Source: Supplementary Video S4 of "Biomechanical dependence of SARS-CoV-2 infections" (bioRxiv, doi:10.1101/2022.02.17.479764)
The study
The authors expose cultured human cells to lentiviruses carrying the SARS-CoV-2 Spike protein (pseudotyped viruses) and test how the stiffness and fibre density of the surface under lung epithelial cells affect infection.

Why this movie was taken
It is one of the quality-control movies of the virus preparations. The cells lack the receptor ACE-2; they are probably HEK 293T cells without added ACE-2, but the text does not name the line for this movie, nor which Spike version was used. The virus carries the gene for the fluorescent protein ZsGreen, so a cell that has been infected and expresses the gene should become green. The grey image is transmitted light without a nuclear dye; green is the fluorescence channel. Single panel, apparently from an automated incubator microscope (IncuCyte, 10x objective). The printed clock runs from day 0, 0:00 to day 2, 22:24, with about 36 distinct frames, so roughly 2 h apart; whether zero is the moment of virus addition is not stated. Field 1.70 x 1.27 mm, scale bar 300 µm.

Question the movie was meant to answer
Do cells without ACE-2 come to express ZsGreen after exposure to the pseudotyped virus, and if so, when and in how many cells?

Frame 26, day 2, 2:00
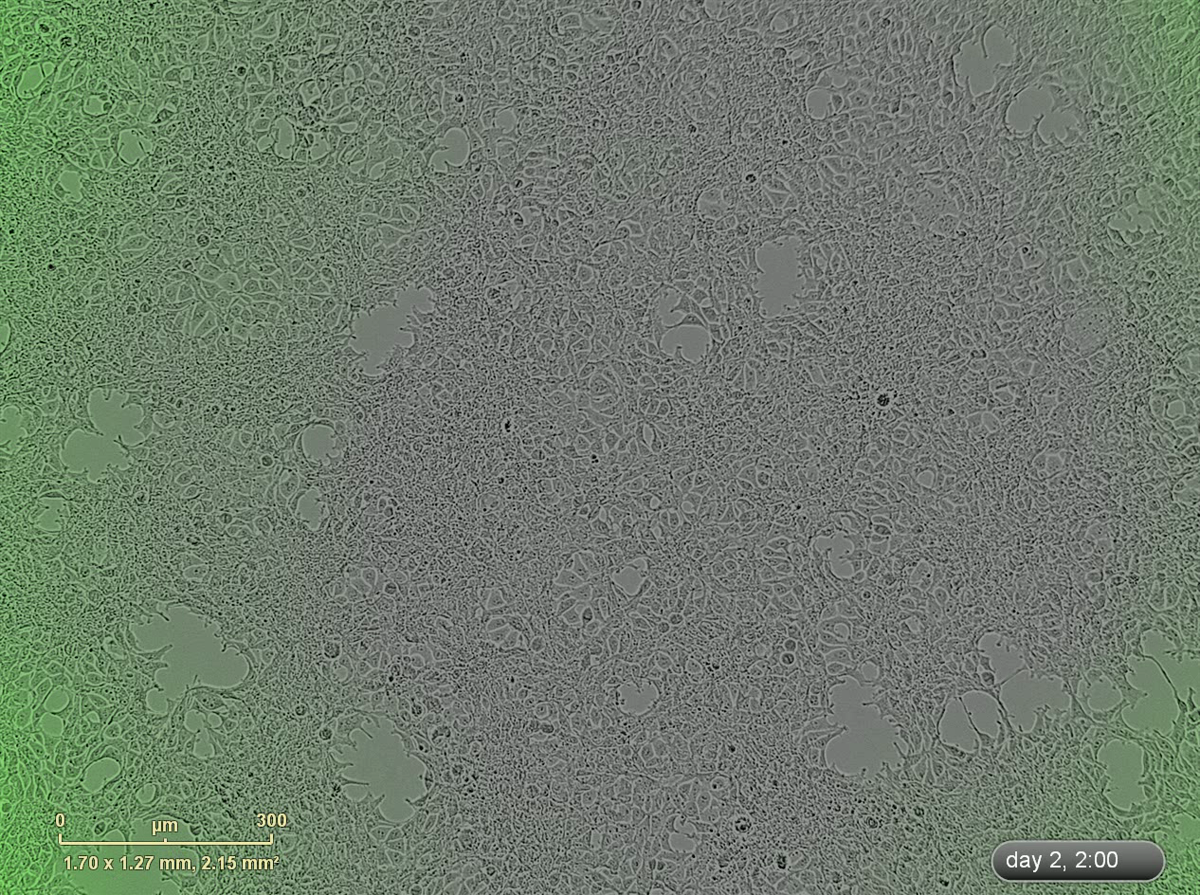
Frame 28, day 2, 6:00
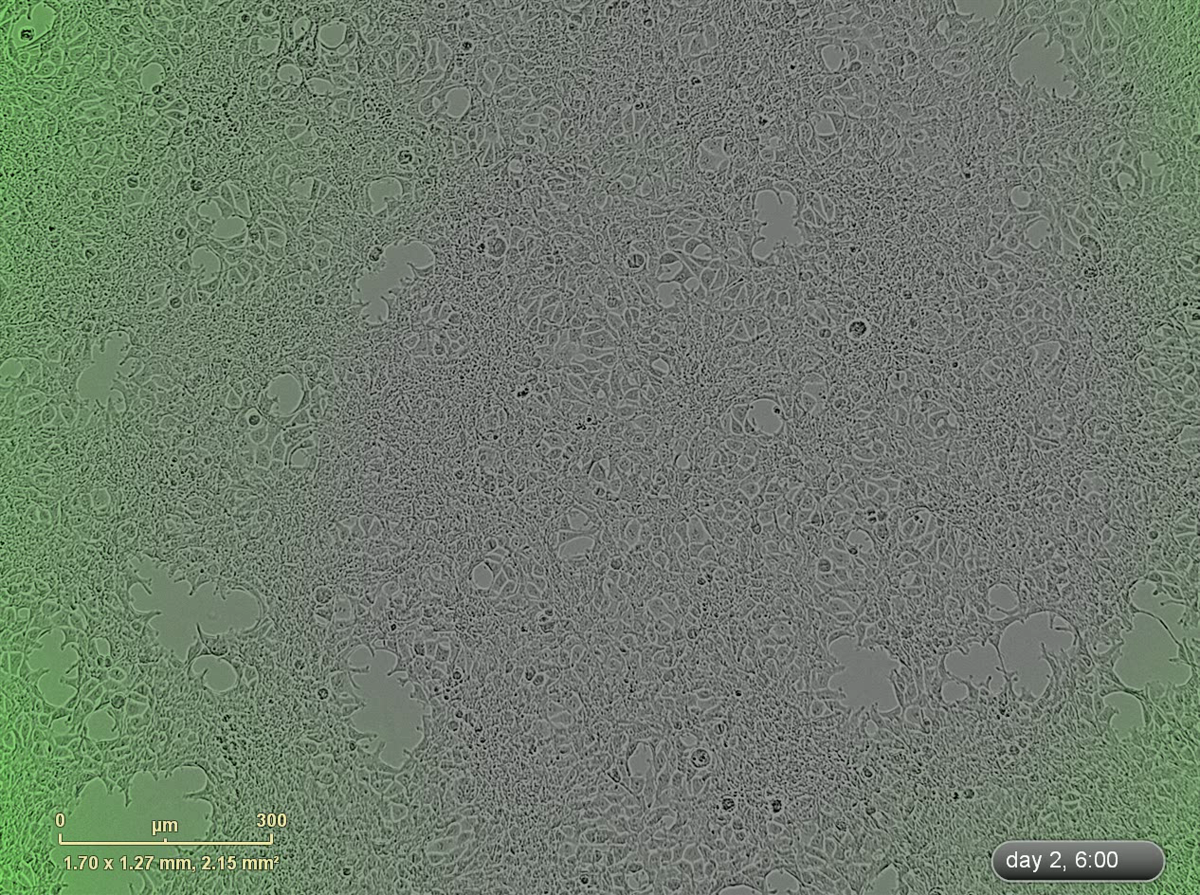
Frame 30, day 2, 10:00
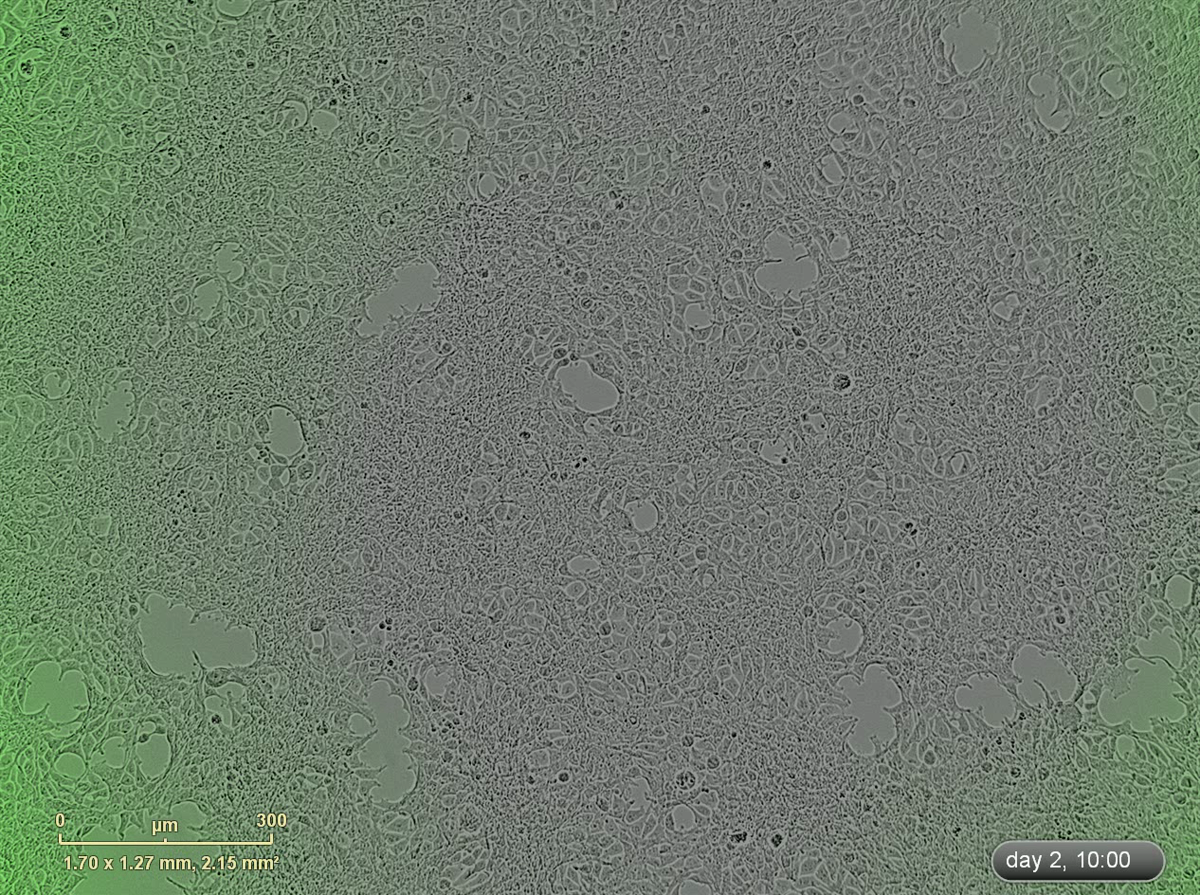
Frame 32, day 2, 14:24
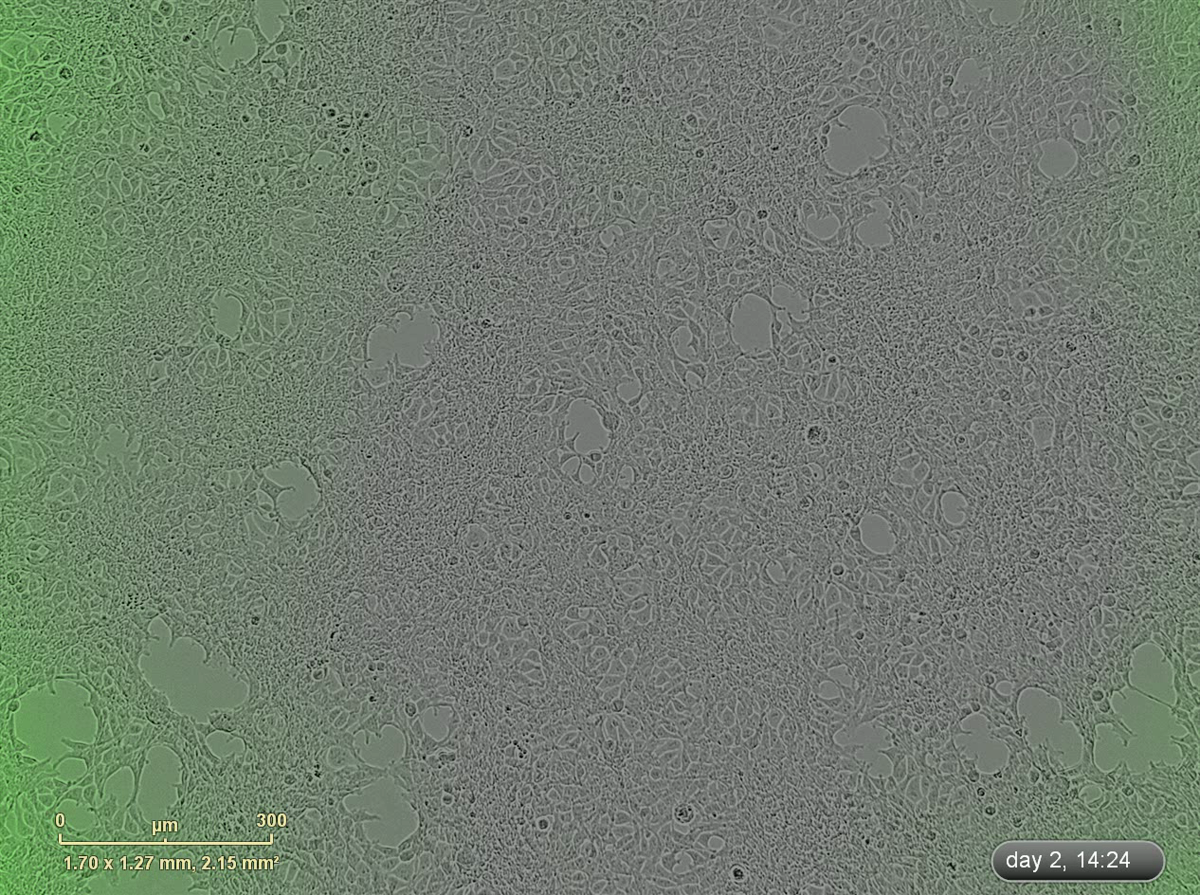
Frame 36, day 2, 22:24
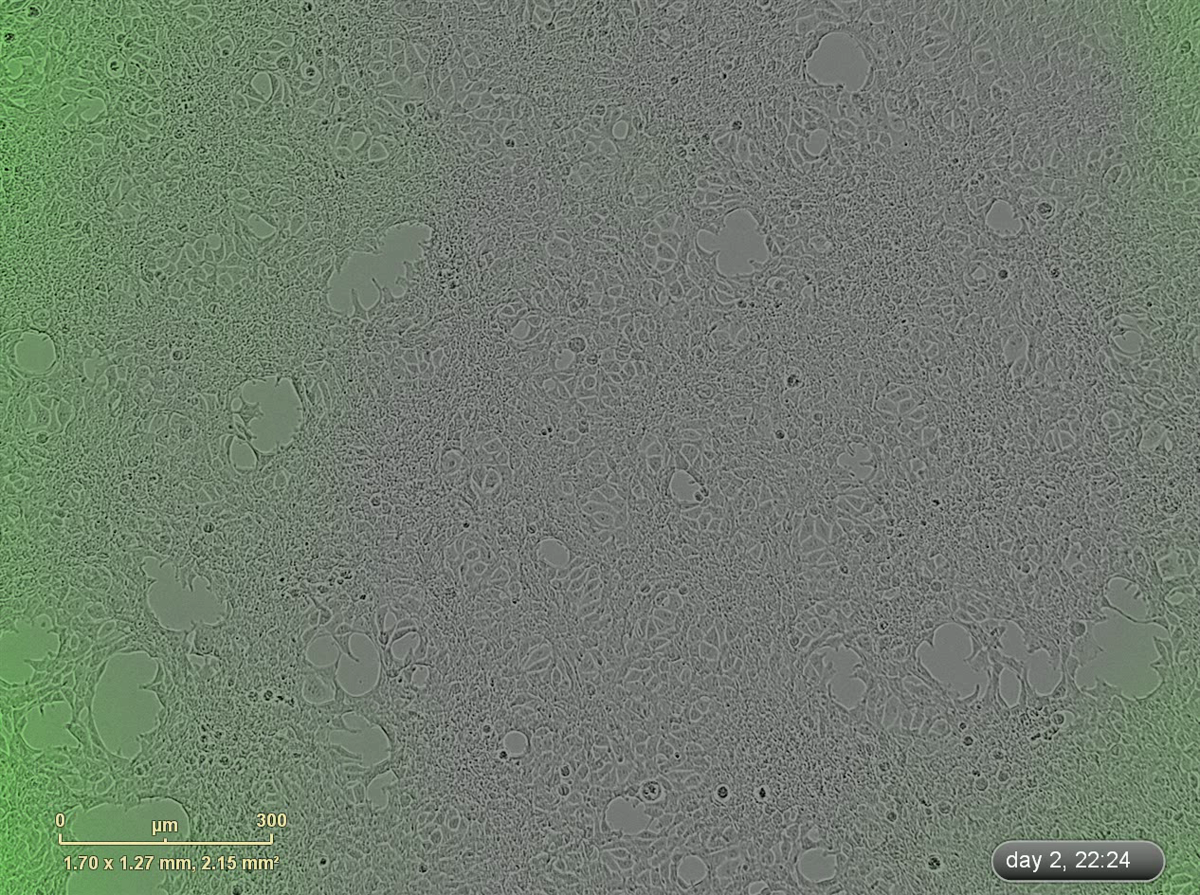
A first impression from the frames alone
Healed openings seem to reopen at the same place, as if the sheet keeps a weak spot. Seen: a pair of small openings lies here at 42 h, shrinks at 44-46 h and is sealed by 48 h. The site is then covered by unusually broad, pale cells at 50-52 h. From 54 h openings reappear there, and one or more remain at 58-68 h. Using the elongated gap as a landmark, the early and late openings sit at nearly the same offset, so the view shifts do not explain the match. Inference: closing by stretching a few cells, rather than by adding cells, leaves a thin, low-density scar that later fails under actomyosin tension. A local patch of poor substrate adhesion would look the same. The notes report sealing and later holes, but not that they share a site.

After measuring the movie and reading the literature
Holes reopen within loose patches of cells
In a nearly full dish of cultured cells, one patch of broad cells opened, closed and opened again, and across the dish 45 of 53 new holes appeared where cells were already unusually broad, whereas a special weakness left by healing could not be shown.

What could not be shown comes first. That healing leaves a weak spot is not supported: the excess of reopening at healed sites in this movie fades under modest changes of the analysis, and tension, adhesion, cell number and the plastic were not measured.

The single event is real. After registration on cell texture, the patch left of the elongated gap is closed at 40 h, has two holes at 42 h, no measurable hole at 48-52 h under broad cells, and two holes again at 54 h. It is open until about 64 h, closed at 66 h, and another hole lies nearby at 68-70 h. Following the tissue by optical flow, the later holes are 31-36 µm from the first, one to two cell widths. The patch reopens, not the same point. The first pair were themselves new.

With 29-47 holes per frame, one example proves little, so all openings were counted. In this movie 45 of 53 appeared in the quarter of the sheet with the broadest cells one frame earlier, and 35 of 53 three frames earlier, against 25% expected from shifted maps. This holds after removing spots with tiny pre-existing holes (34 of 41), spots near other holes (37 of 41) and frames after a focus change (33 of 41). Video S3 agrees (42 of 58). Video S1 is borderline (8 of 18, and 1 of 5 in the strict set). Video S2 still has wide gaps and cannot be tested.

Healed sites were then followed forward. Nineteen of 88 reopened within 15 px against 12% expected, but the excess is not significant before the focus change (10 of 57), with larger size cuts (8 of 48; 3 of 24) or at 25 px. It is stronger in S3 (16 of 63 against 13%), though not at every cut. When broadness and distance to other holes are included, having healed adds nothing detectable in S4 or S3. S1 disagrees in that model, but loses every reopening with a larger size cut.

The simplest account, inferred, is that late gaps close by spreading of few cells, the patch stays loose, and ordinary movement reopens it. Because the sheet hardly slides, a poor spot on the surface remains possible.

The source paper uses the movie only to show absence of infection; Figures 1-4 and the supplied PDF show nothing about holes. The nearest paper opened already says monolayer holes can vanish and form again, in simulation. What is left as new is the count linking openings to already broad cells in these films. It is a modest, ordinary result. Nuclear labels and recoated wells would test the cause.

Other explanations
(1) True healed scar, memory beyond looseness (about 8%). For: S1 history term 1.31 (0 of 200 shifts as high), and a cruder matched comparison, S4 36 of 146 versus 27.9 expected (p=0.04) and S3 24 of 96 versus 15.1 (p=0.01) (sites counted repeatedly). Against: no independent term in S4 or S3; S4 excess not robust; S1 reopening is 0 of 46 with the larger size cut, so its signal may be detection flicker. (2) Fixed weak spot on the surface (about 10%): untestable here, since the patch tissue moves only about 5-8 px in 12 h; the displaced reopening speaks slightly against it. (3) Chance among many holes (about 7%): 29-47 holes per frame from frame 20. In the overlap test 20 of 55 openings lay on formerly open ground versus 14.5 expected (p=0.06), 17.4 after texture matching (p=0.26). (4) Detection or focus artefact: excluded by eye for this site; contrast falls from frame 32, but the main reopening precedes it. (5) Virus effect: no basis; the paper reports no infection in S4.

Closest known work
PMC13469578 (opened) is nearest: it states that holes in active monolayers 'can grow, shrink, annihilate, and nucleate again at a later time', and ties nucleation to local stretching near topological defects, arguing against low packing as its cause. Same: holes that close and form again without applied stress. Differs: simulation, no same-patch statistics; it reports MDCK holes on soft but not stiffer gels. Here openings track broad cells in real films. PMC11525174 (opened by passages): holes under stretch or raised contractility that grow to full rupture. PMC6497229 (opened by passages): short-lived endothelial gaps, with frequency, lifetime and vertex or border position. PMC4309897 (abstract only): closure of non-adherent gaps, relevant to the surface rival. Left as new: only a count that openings favour already-broad patches in this cell culture, with one documented reopening patch.

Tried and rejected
Plain texture SD as a looseness measure: the visibly broad patch was no outlier (percentile 29-35 when sealed), so a coarse/fine index was substituted after seeing that; it is a proxy, not cell area, and was chosen partly because it picks up this patch. Event counts differ between scripts (55 and 53 in S4, 19 and 18 in S1) because the eligibility rule for the centroid differs slightly. The overlap test mixes shrinking edges of large gaps with healed holes. Results that went against the scar idea: S4 at 25 px, after size cuts and before the focus change; S3 from frame 21 (10 of 48 versus 13%, p=0.07) and with the largest cut (4 of 19, p=0.12). For it: S3 16 of 63 (p=0.005), 9 of 39 before frame 32 (p=0.03) and 10 of 32 (0 of 60 shifts). The p values are uncorrected, and the last set uses only 60 shifts. Frames 36 and 37 are near-duplicates. Not possible: cell counts (no nuclear label), tension, recoating. One field per condition.

